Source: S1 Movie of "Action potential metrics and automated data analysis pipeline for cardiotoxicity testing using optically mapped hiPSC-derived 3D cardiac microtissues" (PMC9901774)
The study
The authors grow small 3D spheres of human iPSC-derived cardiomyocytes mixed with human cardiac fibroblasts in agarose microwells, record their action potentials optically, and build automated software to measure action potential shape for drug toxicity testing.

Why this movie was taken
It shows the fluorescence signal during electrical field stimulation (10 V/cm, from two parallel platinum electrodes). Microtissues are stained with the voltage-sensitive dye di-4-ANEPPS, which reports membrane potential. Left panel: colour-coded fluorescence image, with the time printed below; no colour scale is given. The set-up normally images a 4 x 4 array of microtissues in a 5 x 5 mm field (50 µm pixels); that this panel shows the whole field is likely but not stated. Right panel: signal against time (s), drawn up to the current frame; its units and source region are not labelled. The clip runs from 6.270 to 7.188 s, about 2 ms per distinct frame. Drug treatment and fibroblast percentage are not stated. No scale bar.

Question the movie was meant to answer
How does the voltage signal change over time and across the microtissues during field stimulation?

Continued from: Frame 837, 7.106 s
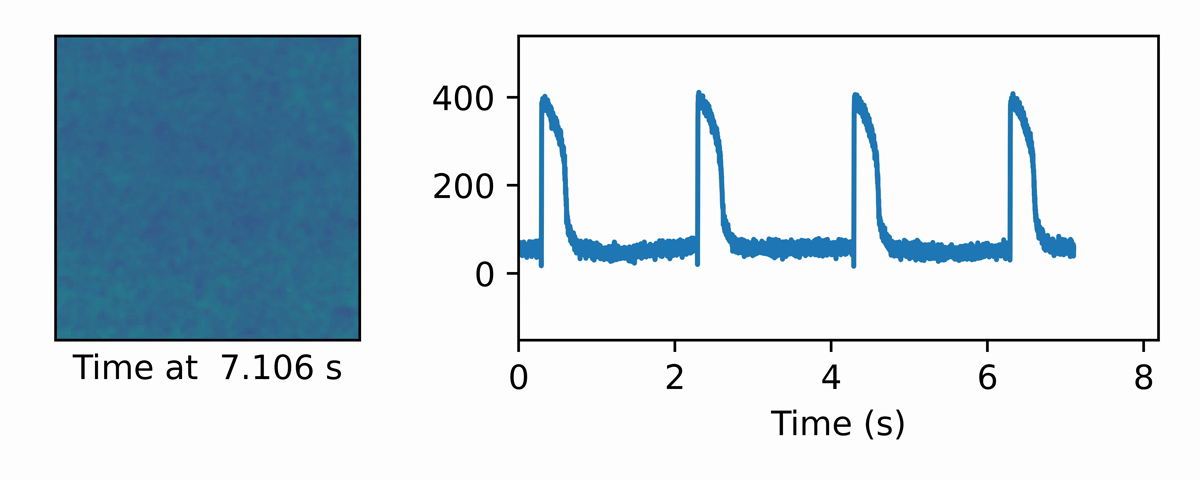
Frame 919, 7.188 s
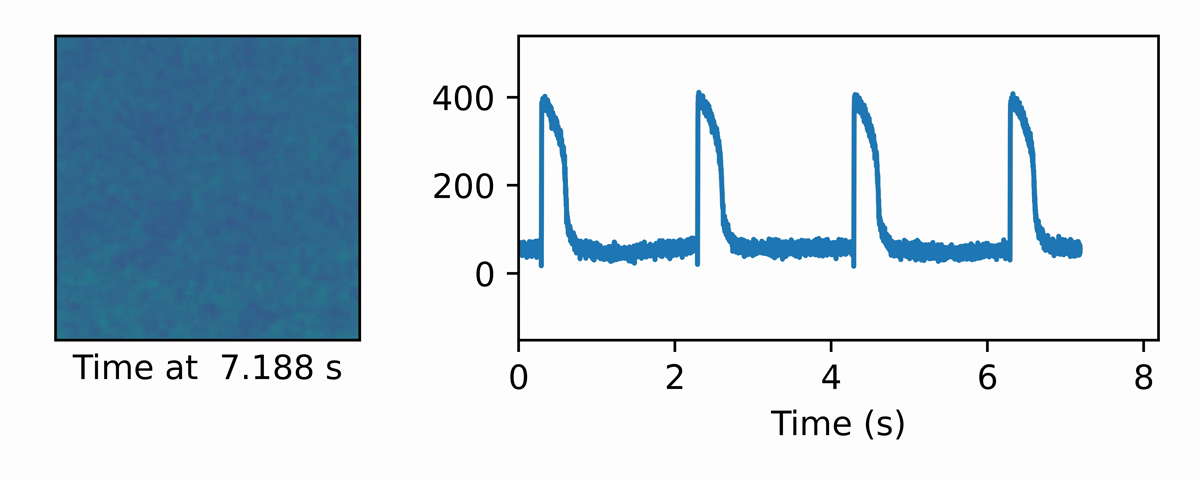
The cardiomyocytes stay at rest, about 895 ms after the upstroke. The trace remains within its noise band near 50 to 60, and no sphere fires again, so the sampled cells show no spontaneous beat or afterdepolarisation. The edge sphere's rim is now only just above the agarose, about a third of its excess at 6.990 s and still falling; its margin has not yet dropped to its level before the stimulus, so the clip ends just before that sphere's return is complete.

The complete trace adds one detail about stimulation: the first three upstrokes each begin with a brief dip to about 20, just below the noise, while the fourth dip, to about 30, is smaller and less certain. The map at 6.288 s shows real hyperpolarisation of the anode-facing half of every sphere, so the sampled region may lie toward that side, although a stimulus artefact is possible.

Over the whole beat, the field polarises every sphere the same way, and excitation follows within milliseconds, first on the cathode-facing side. Recovery is less uniform, probably because contraction distorts the local signal and action potential duration may vary between uncoupled spheres. One cycle cannot separate these causes; blocking contraction would.

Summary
Each microtissue is a sphere of human iPSC-derived cardiomyocytes and fibroblasts that behaves as an excitable unit, probably coupled by gap junctions, while agarose separates it from its neighbours. The spheres rest at 6.270 s. At 6.288 s the field pulse depolarises the same half of every sphere and hyperpolarises the other half about equally. By 6.290 s the depolarised, probably cathode-facing half is rising alone; by 6.292 s the opposite half has caught up, and by 6.294 s every sphere has reached about 90% of its plateau, probably through sodium current. The signal peaks near 6.33 s, then declines slowly through a plateau that L-type calcium current probably supports. Final repolarisation is steepest from about 6.59 to 6.62 s, probably through hERG and other potassium currents, and slows into a tail that reaches rest near 6.82 s. Lopsided bright and dark patches, probably contraction, outlast the electrical recovery; most are gone by about 7.0 s, but one edge sphere is still returning when the clip ends. The trace records four similar beats 2 s apart, with no extra beats.

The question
The movie answers this largely for onset and partly for recovery. The order is clear: rest at 6.286 s, opposite-sided polarisation at 6.288 s, excitation led by one side at 6.290 s, whole spheres firing by 6.292 s, a plateau through 6.506 s, uneven repolarisation at 6.590 s and electrical rest by 6.874 s. All 16 spheres fire within about one 2 ms sample of each other. Within a sphere the depolarised side leads by only about 1.5 ms along the field and hardly at all across it, too brief to measure a conduction speed securely. Half-repolarisation comes about 295 to 325 ms after the stimulus in most spheres and earlier, 265 to 285 ms, in two neighbours whose signal is strongly lopsided. Local repolarisation is uncertain because probable motion distorts the map. The trace comes from an unstated region and appears to be drawn about 2 ms behind the map. Only one beat is mapped, without an unstimulated comparison.

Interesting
1. Whole spheres polarise in opposite directions at 6.288 s, and the depolarised side then fires first. This suggests the cells share current as one syncytium, with excitation starting at the cathode-facing side. I am confident of the polarisation and the lead, moderately of the coupling. Reversing electrode polarity should swap the sides; a gap-junction blocker such as carbenoxolone should weaken the sphere-wide pattern; faster sampling could separate a conducted wave from near-simultaneous firing.

2. Bright caps and dark margins face different ways and, in one edge sphere, persist beyond 7.1 s, more than 500 ms after steep repolarisation. Slow relaxation, perhaps from slow calcium removal, is likely; I am fairly confident of motion, less of its cause. Blebbistatin should abolish the pairs, as it removes the post-repolarisation artefact in iPSC-derived cardiomyocyte sheets (PMC10487143), and calcium imaging with motion tracking could separate calcium removal from passive recoil. Without correction, motion could bias late-repolarisation measures in drug tests.

3. Two neighbouring spheres look about three-quarters recovered at 6.590 s while the other fourteen keep about 40 to 65% of their plateau. Their action potentials may be shorter, but both carry strong motion-like pairs, so confidence in a real difference is low. Repeated beats with contraction blocked, then cell counts per sphere and rotation of the mould, would test this.

